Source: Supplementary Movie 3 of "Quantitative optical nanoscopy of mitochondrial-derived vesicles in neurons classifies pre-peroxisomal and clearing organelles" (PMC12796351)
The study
The authors use STED super-resolution microscopy on cultured primary rat hippocampal neurons (5 to 10 days in vitro) to examine the shape, contents and behaviour of mitochondria and of small mitochondria-related structures too fine for confocal imaging.

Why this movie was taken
It is part of the basic live description of mitochondria alongside the endoplasmic reticulum (ER); no drug or stress treatment is mentioned. Magenta is the outer mitochondrial membrane (Halo tag on the OMP25 targeting peptide, Halo-OMM); cyan is the ER (SNAP-Sec61β). There are three panels of the same field: left, merge; middle, ER alone; right, mitochondria alone. It is a two-colour STED time-lapse of 70 time points, 1.3 s apart, with a clock (min:s) running from 00:00 to 01:29. The paper says Movies 1–3 were smoothed with a low-pass Gaussian filter. The scale bar is labelled 1 µm in the frames (the supplement's "1 mm" appears to be a typing error).

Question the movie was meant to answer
How are mitochondria and the ER arranged relative to each other, and how do their shapes and positions change over seconds?

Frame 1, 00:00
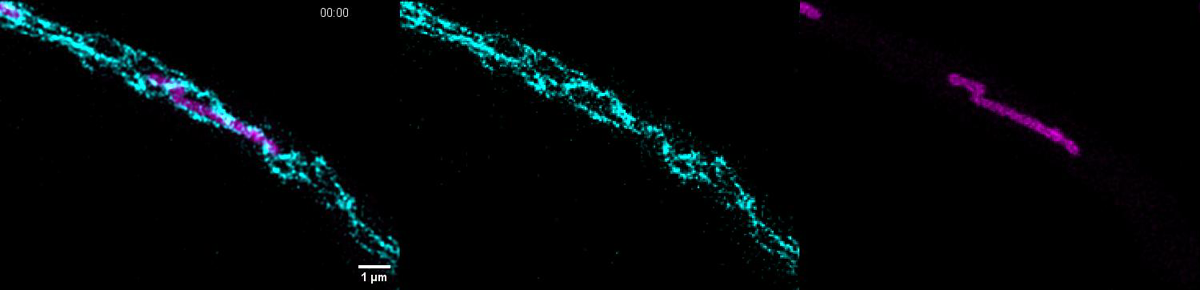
This is a stretch of a cultured hippocampal neuron's process, where ER and mitochondria share a corridor only about a micrometre wide. Without an axonal or dendritic marker, its identity stays open. SNAP-Sec61β marks the ER membrane and Halo-OMM the outer mitochondrial membrane. In neurons generally, the ER runs continuously through neurites, while mitochondria are separate organelles that motors carry along microtubules or that tethers hold in place. Where the two membranes come within tens of nanometres, they can exchange calcium and lipids, and ER tubules can mark sites of mitochondrial division. The movie asks how this arrangement shifts over seconds in unstressed cells.

At the start, the ER forms a few lengthwise tubules that part and rejoin into elongated loops. One mitochondrion, about 4.8 µm long and 0.3–0.4 µm thick, lies among them, and the end of a second lies about 4.5 µm away, on the side of its sharp kink. ER strands flank the long mitochondrion and overlap it at several places, including near the kink. The outer membrane label continues through the kink, so it looks like a bend rather than a completed division. In its far third, away from the kink, a compact patch of outer membrane signal already shines about 40% brighter than the rest, and the last half-micrometre is slightly waisted. Overlap suggests close apposition but cannot establish contact, because strands passing above or below would also overlap. A single frame cannot show whether the mitochondrion is moving or anchored.

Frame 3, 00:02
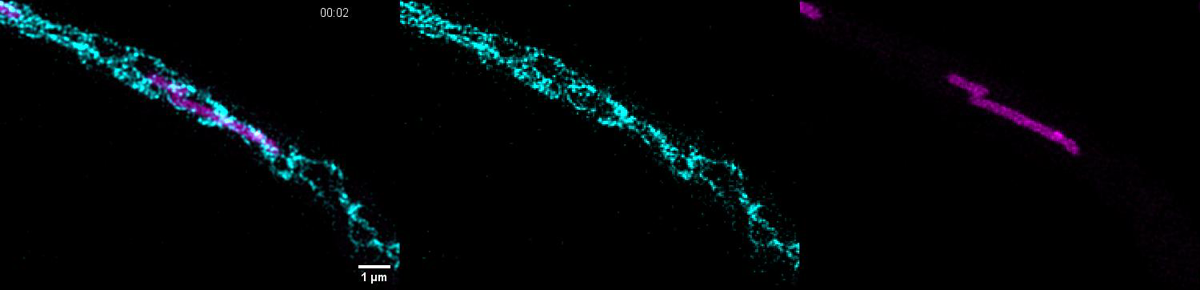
The ER is remodelling within seconds while the mitochondrion it surrounds stays in place. Just beyond the mitochondrion's end, the ER strands bow apart over about 2.6 s. The tangle there opens into a wide loop, and the loop nearest the mitochondrial tip becomes smaller and rounder. Tubules sliding along microtubules, shifting junctions or an unlabelled organelle pushing between strands could each do this; the frames do not distinguish them. Small breaks in the Sec61β signal probably reflect sparse labelling rather than severed tubules.

Both mitochondria hold position, arguing against fast motor transport in this interval, since at typical speeds of 0.5–1 µm/s they would have moved one to a few micrometres. The long one is not rigid, though: its short arm straightens, turning the kink into a sharper step. The outer membrane signal still appears joined there, so there is no sign of division, but two overlapping mitochondria remain possible. ER still lies along the long segment, consistent with a lasting association.

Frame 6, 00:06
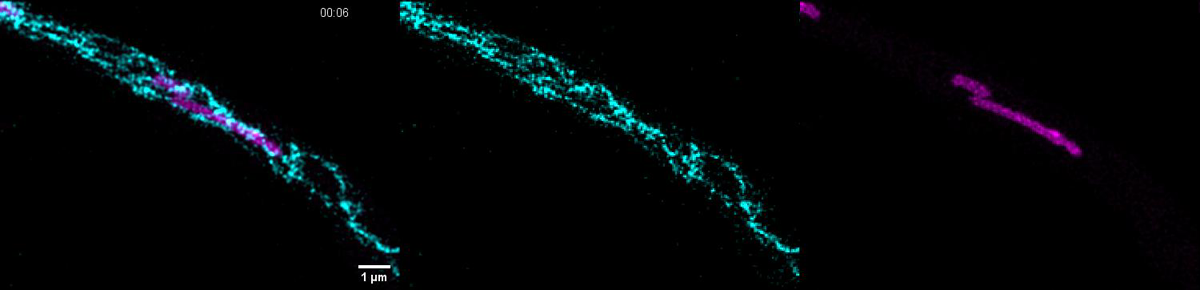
The ER keeps rearranging around a mitochondrion that barely moves, and its loops are short-lived. Farthest along the neurite, the small ER loop narrows within about 1.3 s and is a single strand by 00:06. Its two sides may have zipped together, or one may have retracted or left the focal plane. The larger loop just past the mitochondrial tip survives but changes outline, so neighbouring stretches of ER remodel independently rather than the whole neurite shifting.

Alongside the mitochondrion, small rounded ER meshes give way to longer strands that run along both flanks, and one strand then bows outward beside the kink. ER signal nevertheless overlaps the kink in every frame, which makes chance crossing less likely, though it still does not prove a tether. ER can mark division sites in other cells, but here the outer membrane signal remains joined without progressive thinning. The short arm flexes only slightly, and both mitochondria remain in place, consistent with docking or a pause in transport.

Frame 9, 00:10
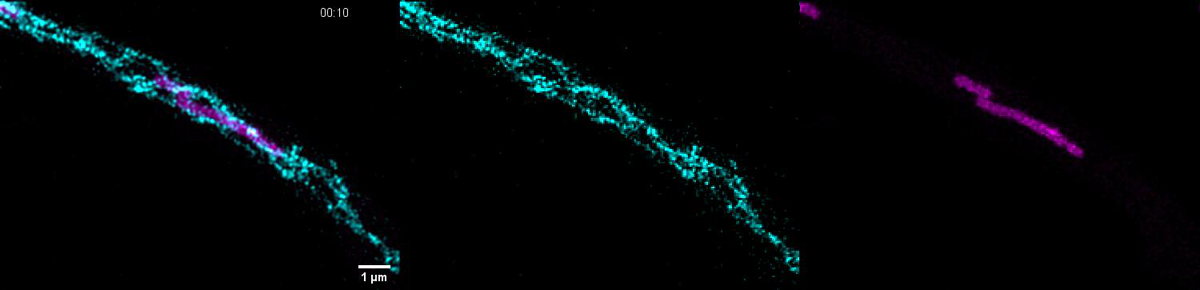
The ER loop beyond the mitochondrial tip is closing, so the opening seen earlier was temporary. From 00:07 to 00:09 its two sides draw together, and by 00:10 the wide gap is largely replaced by a narrow, tangled mesh, while a smaller mesh appears farther along the neurite. Sliding junctions or zippering tubules could do this, as could a passing unlabelled organelle that had held the strands apart; the last is a guess, since no cargo is visible.

The far tip of the long mitochondrion is beginning to pinch off as a rounded end piece. About 0.6 µm from the end, the outer membrane signal has dropped from roughly 60% of the neighbouring body at the start to 40–45% at 00:09–00:10. Just on the body side of this waist, the bright outer membrane patch persists with Sec61β over it. That could be a stable apposition, gathered membrane, or a small separate body lying over the mitochondrion; bleed-through may add to the overlap but cannot make the outer membrane label itself brighter only there.

The second mitochondrion holds position, but the long one has begun to creep away from it, by about 0.15–0.2 µm since the start. That is far slower than motor runs, as if a weak pull, or drag against tethers, were acting on it.

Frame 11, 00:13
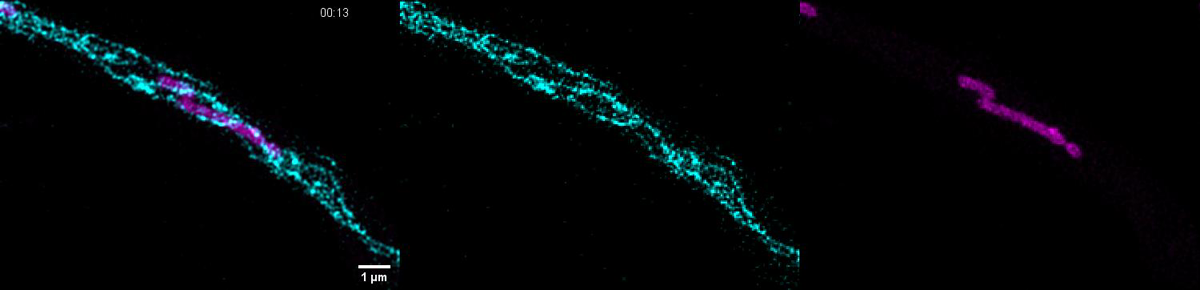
The long mitochondrion narrows further near its far tip, continuing the waist that had been deepening, so this is a candidate division or budding site. By 00:13 a rounded end piece roughly 0.5 µm long is joined to the body by a thin neck, whose outer membrane signal is about a third of that in the adjacent body. ER overlaps this neck and tip but is no denser there than on the neighbouring mitochondrion. In other cells ER constricts the membrane before Drp1 is recruited (PMC8429648); nothing here shows that it is doing so. The bright outer membrane patch lies on the body side of the neck, so it does not mark the exact site. A local twist or tilt out of focus could also thin the signal; one frame cannot establish separation.

Beyond the tip, the ER briefly reopens into a loop at 00:11, then refills with fine mesh under an arched strand, so the earlier closure was not lasting. Near the kink, ER strands draw out into longer meshes. The long mitochondrion keeps creeping away from its neighbour, the kinked end more than the far tip, so the organelle is slowly crowding up on itself rather than being carried off as a rigid rod.

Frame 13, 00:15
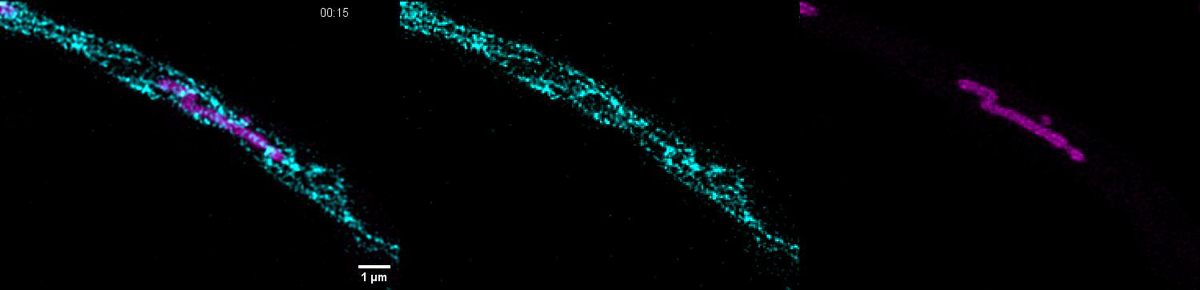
A small outer-membrane-positive body, about 0.3 µm across, now stands beside the far half of the long mitochondrion, a possible bud or mitochondria-derived vesicle. It is absent at 00:14 and present at 00:15, separated from the flank by a faint, incompletely dark gap with some Sec61β signal in it. In the same 1.3 s the bright outer membrane patch, visible since the start and still strong at 00:14, vanishes from a point about 0.45 µm nearer the tip. The signal lost there is similar in amount to the signal in the new body. Gathered membrane may therefore have bulged out sideways and begun to pinch, which is how the published description of this movie reads it. Alternatively, a small separate body that had been lying over the mitochondrion slid off it; with the outer membrane alone labelled, the two look the same.

The neck at the far tip is still present, slightly fuller at 00:15 than at 00:14, so it may be a labile constriction or a twist. Past the tip, the ER rounds into a clear loop at 00:14, which loosens into mesh one frame later. The kink stays joined under overlapping ER while the whole mitochondrion creeps on slowly, now about 0.2–0.35 µm from where it began.

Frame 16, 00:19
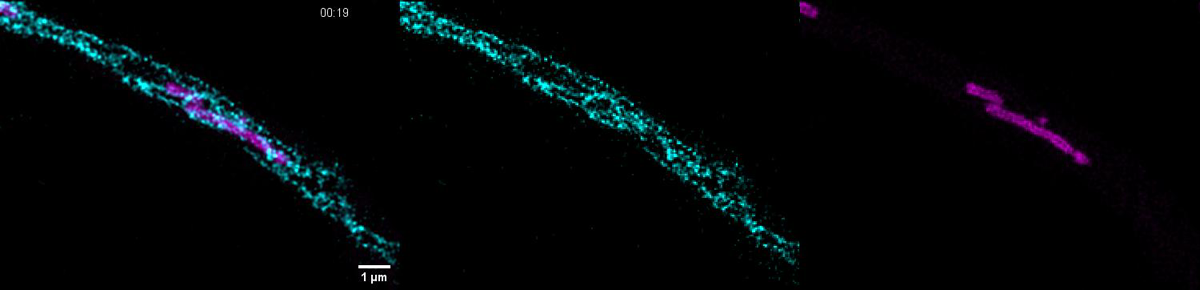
The small outer-membrane body stays put for about 4 s while the mitochondrion beside it slides on, which points to an anchor of its own. It holds the same place in the neurite to within about 0.1 µm from 00:16 to 00:19, whereas the mitochondrion moves a further 0.2–0.3 µm past it. A vesicle tethered to ER or cytoskeleton would do this; so would a bud on a flexible stalk, or one whose base slides along the outer membrane. It looks pressed against the flank at 00:16–00:18, then a little separated by 00:19, so neither release nor reabsorption is established. ER strands run over and beside it, close enough for contact but unable to prove it.

The far-tip neck is sharp at 00:16 and somewhat fuller at 00:18–00:19, a labile constriction or twist rather than steady progress to scission. Sec61β signal is now nearly twice as dense at this neck as on the mitochondrion to either side, so ER could be helping shape it.

At the kink, the short arm and long segment lie more nearly side by side with a fainter link, making two abutting mitochondria more plausible. ER beside the short arm opens into a loop at 00:16–00:18, then partly refills.

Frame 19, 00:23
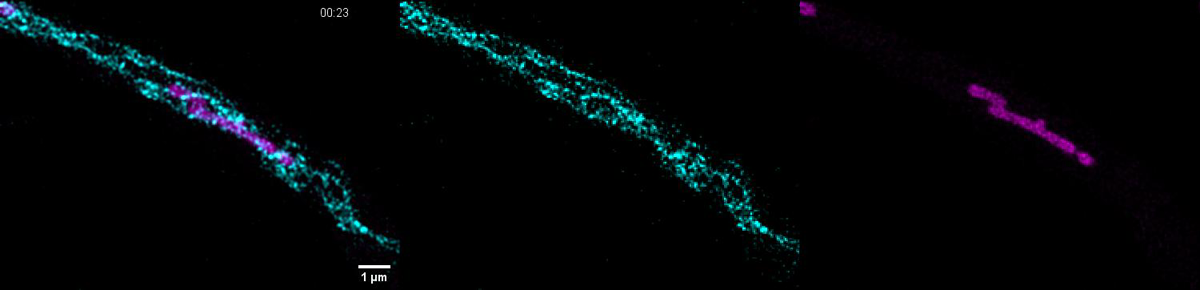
The mitochondrion continues its slow slide past the small side body, which alternates between separate and joined. A faint gap parts it from the flank at 00:20–00:22, but by 00:23 it is a low bump continuous with the outer membrane. It has still not shifted along the neurite, although the mitochondrion is now 0.55–0.75 µm from its starting place. A tethered vesicle touching and leaving the flank fits well; a thin stalk that shortens, with its base sliding, could also explain it. Actual fusion is unproven.

The far-tip neck persists and is again thin at 00:23, much as at 00:16; the end piece has moved outward with the whole organelle rather than away from it. Strong Sec61β signal covers the neck, and ER mesh gathers around the tip from 00:22. ER-assisted constriction is therefore plausible, but earlier recoveries mean scission cannot yet be called.

Past the tip, the ER reorganises into this mesh and a separate elongated loop, with only sparse strands between them, while the paired strands farthest along reduce mostly to one. The kink looks joined again at 00:20 and 00:23, weakening the case for two abutting mitochondria. A creep of about 0.03 µm/s is far below usual motor speeds and would suit a pull working against anchors.

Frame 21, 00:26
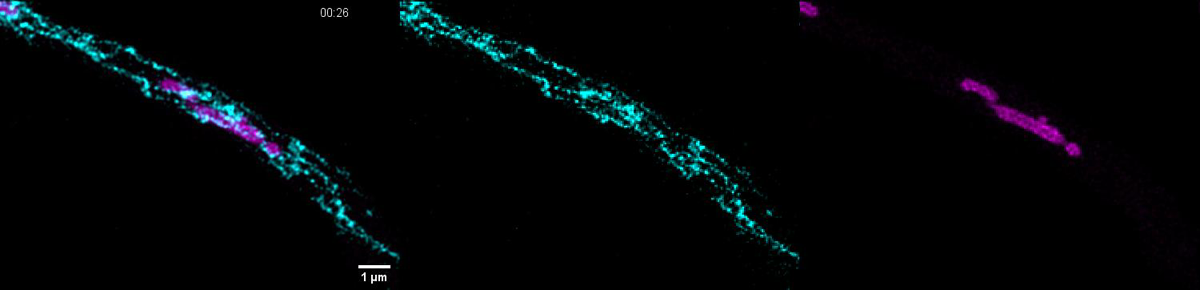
The long mitochondrion recoils. After some 20 s of creeping away from the second mitochondrion, it snaps back toward it in the roughly 1.3 s after 00:24: the far end by about 0.55 µm, most of the ground gained, and the kinked end by only 0.3 µm. The organelle therefore shortens by about 0.2 µm and its body thickens from roughly 0.4 to 0.5 µm. The second mitochondrion moves at most about 0.15 µm, the other way, so field drift is excluded. A tether giving way and releasing stored tension would fit, as would a brief motor pull; rod-shaped mitochondria in frog pigment cells usually shorten during retrograde runs (PMC6013701). Neither force is visible here.

The small side body does not follow: it stays within about 0.05 µm of its place and looks joined again by 00:26. That is good evidence of an attachment separate from the mitochondrion.

The far-tip neck shows its clearest gap so far, with ER at its edge, but the end piece has moved with the body, so a thin link probably persists. The kink is stretched into a short, thin link between body and short arm.

ER around and past the tip also rearranges more in this step than in any other, loops giving way to straighter strands, while a long mesh opens beside the short arm. ER and mitochondrion may be responding to shared forces.

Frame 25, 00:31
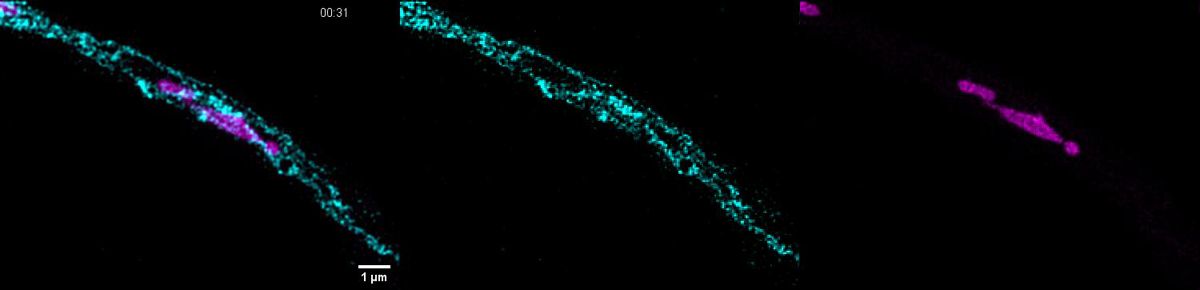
The recoiled mitochondrion redistributes its membrane into a thick middle drawn out at both ends. The link at the kink lengthens into a fine outer-membrane thread, from about 0.2 µm at 00:26 to 0.5 µm by 00:31, running to the short arm. The published description of this movie calls such a thread a nanotunnel joining two mitochondria. In human muscle nanotunnels are up to about 0.2 µm thick and 2 µm long (PMC6513570), so its size fits. ER strands run along both sides of the thread and leave it mostly clear between them, like an elongated ring. Whether the thread joins two organelles or two parts of one is not resolved.

At the far end, the neck reaches its thinnest at 00:28 and 00:31, with about a fifth of the body's signal, but a faint bridge shows at 00:29, so scission is not established. ER is no denser on this neck than on the nearby body, which weakens the idea that ER is squeezing it now. Membrane tension at both ends could produce the shape; no force is visible.

The side body flattens into the widest part of the spindle, and from about 00:27 that spot on the flank shines about 40% brighter than the rest. A small body lying over the mitochondrion, or membrane gathered there, fits better than reabsorption and spreading.

The ER remains faster: a small ring farther along the neurite appears at 00:28, stretches, then collapses by 00:31, as another rounds up beside the end piece.

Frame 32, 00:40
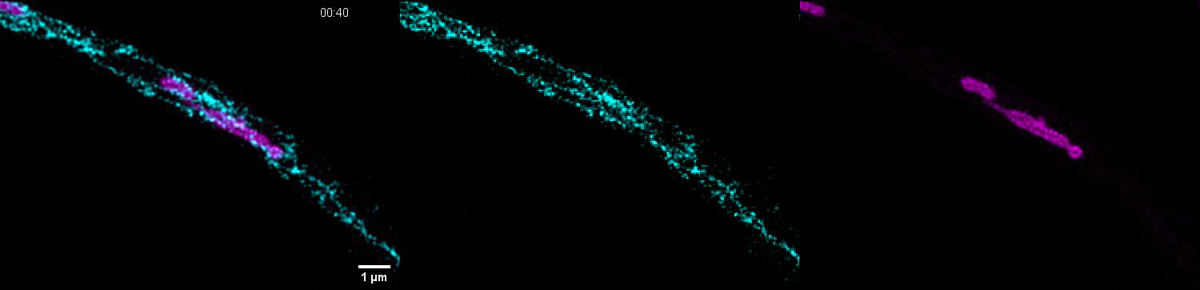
The thread at the kink reaches its full extent while the far neck recovers, so the two thin places behave independently. The thread stretches to about 0.9 µm by 00:36–00:37, flanked by ER on both sides, then shortens to about 0.7 µm by 00:40. The ends of the organelle hardly move meanwhile, so it grows because membrane shifts out of that stretch into the swollen body, and begins to shorten as it returns. Elsewhere, thin tubules drawn out by pulling often retract into the body when the force ends rather than divide (PMC10998583).

The far end relaxes: its taper persists through 00:33, then fills, and by 00:40 the rounded end piece joins the body through a much broader neck. This argues strongly against scission there. Easing tension or constriction could let the membrane even out; a tilt returning to focus is an alternative. The tip creeps outward again by about 0.15 µm.

The bright outer membrane patch on the flank, in place since the side body flattened, persists to 00:37. At 00:39–00:40 it dims as a small bump returns at the same site. The two forms seem to be one structure, lying over the mitochondrion or standing beside it.

The ER ring beside the end piece lasts through 00:32, then breaks up into mesh. A gap between strands widens beside the far end around 00:36, then partly refills.

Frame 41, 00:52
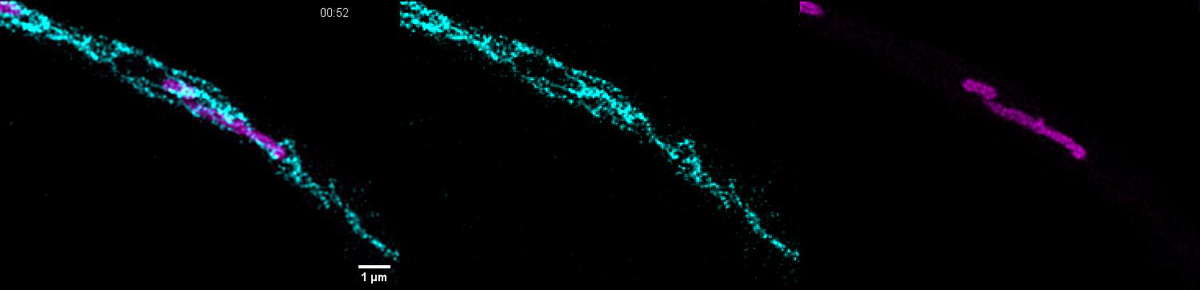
The long mitochondrion finishes evening out, its membrane flowing back from the thick middle into the thread. The thread shortens from about 0.5 µm at 00:41 to under 0.2 µm by 00:48, and by 00:50–00:52 it has thickened into a nearly uniform rod, so the thin link refilled instead of dividing. This supports one continuous organelle, although two mitochondria joined by a nanotunnel, or overlap at the kink, remain possible. The rounded far end merges into the rod, and the tip drifts out another 0.1–0.15 µm, then stops by about 00:46.

The flank bump stands out at 00:41–00:44 as a body almost separate from the flank, as at 00:15–00:24, and remains small at 00:52. It is still in its original place in the neurite, so it is the same persistent structure, not reabsorbed; no release is visible.

The ER holds a lens-shaped opening just beyond the short arm from 00:41 to 00:52, between strands parted there for some time before; it is longer-lived than most earlier loops. An unlabelled organelle or stable junctions could hold it open. The share of Sec61β signal lying over the kink and short arm rises while that over the far third falls, so close ER coverage shifts along the mitochondrion as it stays put. The abrupt ER brightening at 00:52 is field-wide and is not new membrane.

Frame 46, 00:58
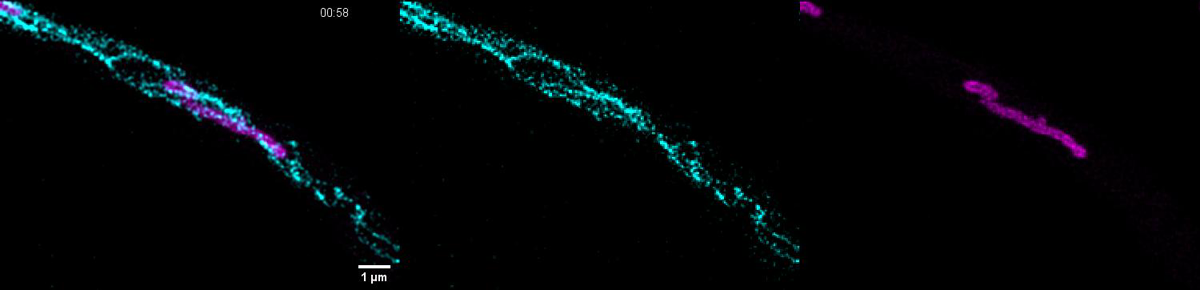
The ER keeps its lens-shaped opening beyond the short arm while redistributing membrane around it, so the opening has now lasted at least 17 s. Its interior looks partly crossed by sparse signal at 00:55, but both sides remain, and by 00:58 a sharp forked junction closes the end nearer the second mitochondrion. A stable junction would explain this persistence; an unlabelled organelle inside is still possible.

The ER near the kink becomes drawn mostly into a strand along one flank, but the share of Sec61β signal over the kink falls only slightly, so the close coverage there is reshaped rather than lost. Farthest along the neurite, the single strand separates into two at 00:57–00:58, either by opening of a closely paired loop or arrival of another tubule in focus.

The mitochondrion keeps its length and position to within about 0.05 µm, without renewed narrowing at the far tip. The creep, recoil and tapering have given way to real docking. Its short arm curls slightly back at the kink, still apparently joined. The flank bump is low around 00:55–00:57 and more distinct by 00:58, at the same spot, so it persists; now that the mitochondrion is still, a bud and a tethered vesicle against the flank cannot be told apart by motion. No release is visible.

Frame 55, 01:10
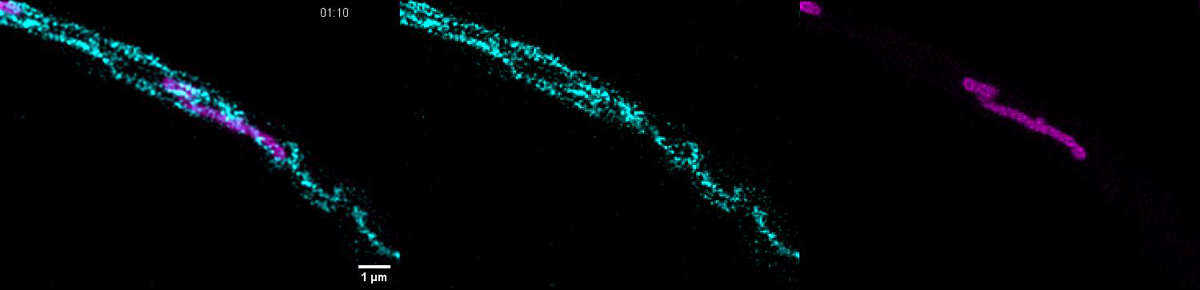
The ER draws together past the mitochondrial tip while the mitochondrion stays in place. Farthest along the neurite, the two strands seen at 00:58–00:59 close into one by about 01:02–01:06, and by 01:10 the ER there is a single wavy strand. Zippering would fit, as would one tubule retracting or leaving focus. ER also curls around the far tip from 01:02, forming a small ring against it by 01:10. The tip neither narrows nor separates, so ER wrapping alone is not evidence of constriction.

The lens-shaped opening beyond the short arm persists but becomes longer and less sharply bounded, as its strands run more nearly parallel. Sliding junctions could produce this.

At the kink, the short arm lies beside the start of the long segment, joined only by a narrow link. The repeated bending and recovery still favours one flexible organelle, though abutting mitochondria remain possible. The flank bump stays small, about 0.1–0.2 µm high and fixed in place, with no release. A stable protrusion would look like this, and so would a vesicle tethered against the flank, which its earlier independence from the sliding mitochondrion makes plausible.

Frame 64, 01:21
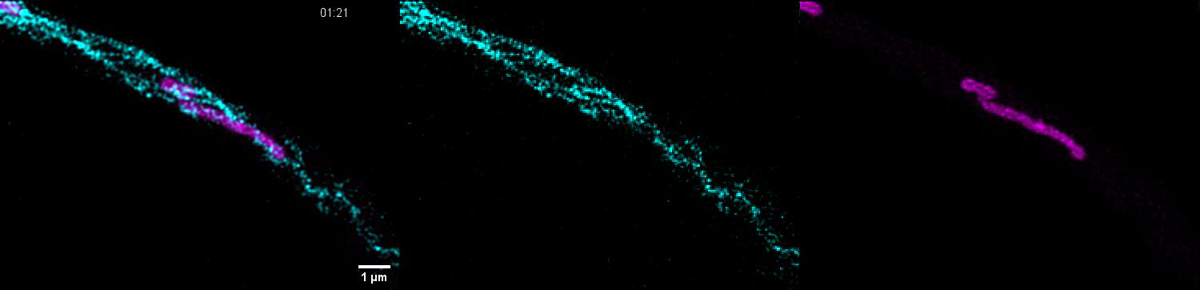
The ER keeps reworking its hold on the mitochondrial tip while the mitochondrion stays docked. The small ring there at 01:10 extends around both sides of the tip by 01:12, then within about 1.3 s draws into a hooked strand, and from 01:15 an arch sits beside the tip, sparser by 01:21. The outer membrane does not narrow under any of these arrangements, which further weakens ER wrapping as a sign of imminent division here.

Along the flank, a broad ER mesh over the middle of the mitochondrion thins by 01:21 to mostly one long strand, while Sec61β signal still overlaps the kink. The lens-shaped opening now grades into long, nearly parallel strands. Farthest along, the single ER strand fades and fragments from 01:18, probably through focus or labelling, since ER nearer the mitochondrion stays brighter.

The kink keeps its narrow link, and the flank bump stays low, about 0.1–0.15 µm, at the same place. Neither division nor vesicle release is visible.

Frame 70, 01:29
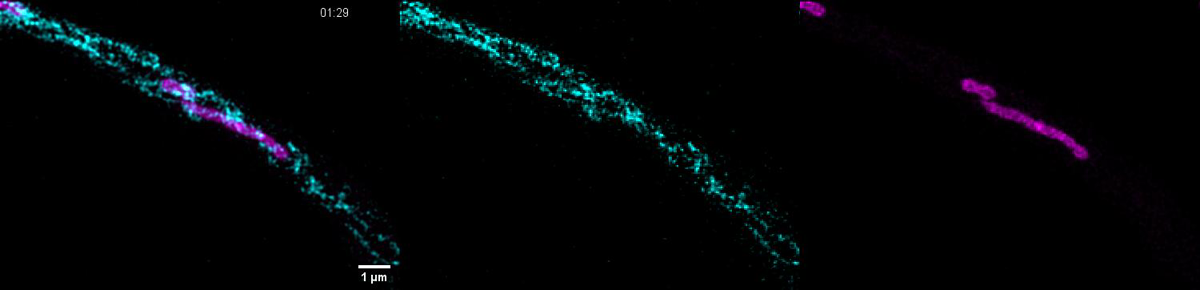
The ER reopens its far strand into a loop while both mitochondria end the movie essentially in place. Farthest along the neurite, the single ER strand forks into two at 01:23, looks double again at 01:25, less clearly so at 01:27, then bounds an elongated loop at 01:28–01:29. Its earlier fragmentation was therefore not lasting loss of ER. Unzipping of paired tubules would fit, as would a second tubule returning to focus. Nearer the mitochondrial tip, the arch gives way to a compact mesh and the wavy strand beyond it straightens, without clear narrowing of the tip.

Sec61β signal stays concentrated over the inner half of the short arm and the kink, suggesting close apposition there, though not proving a tether. The outer membrane link looks fuller by 01:29, again favouring one flexible organelle over two abutting ones. The flank bump sinks almost flush at 01:24–01:25 and is low by 01:29, while outer membrane signal at the same site is up to about 50% brighter than the rest. The structure thus seems to lie over the mitochondrion again rather than to have left. Over 89 s, the ER has remodelled around a mitochondrion that crept, recoiled, thinned reversibly and then docked, with no clear division or vesicle release.

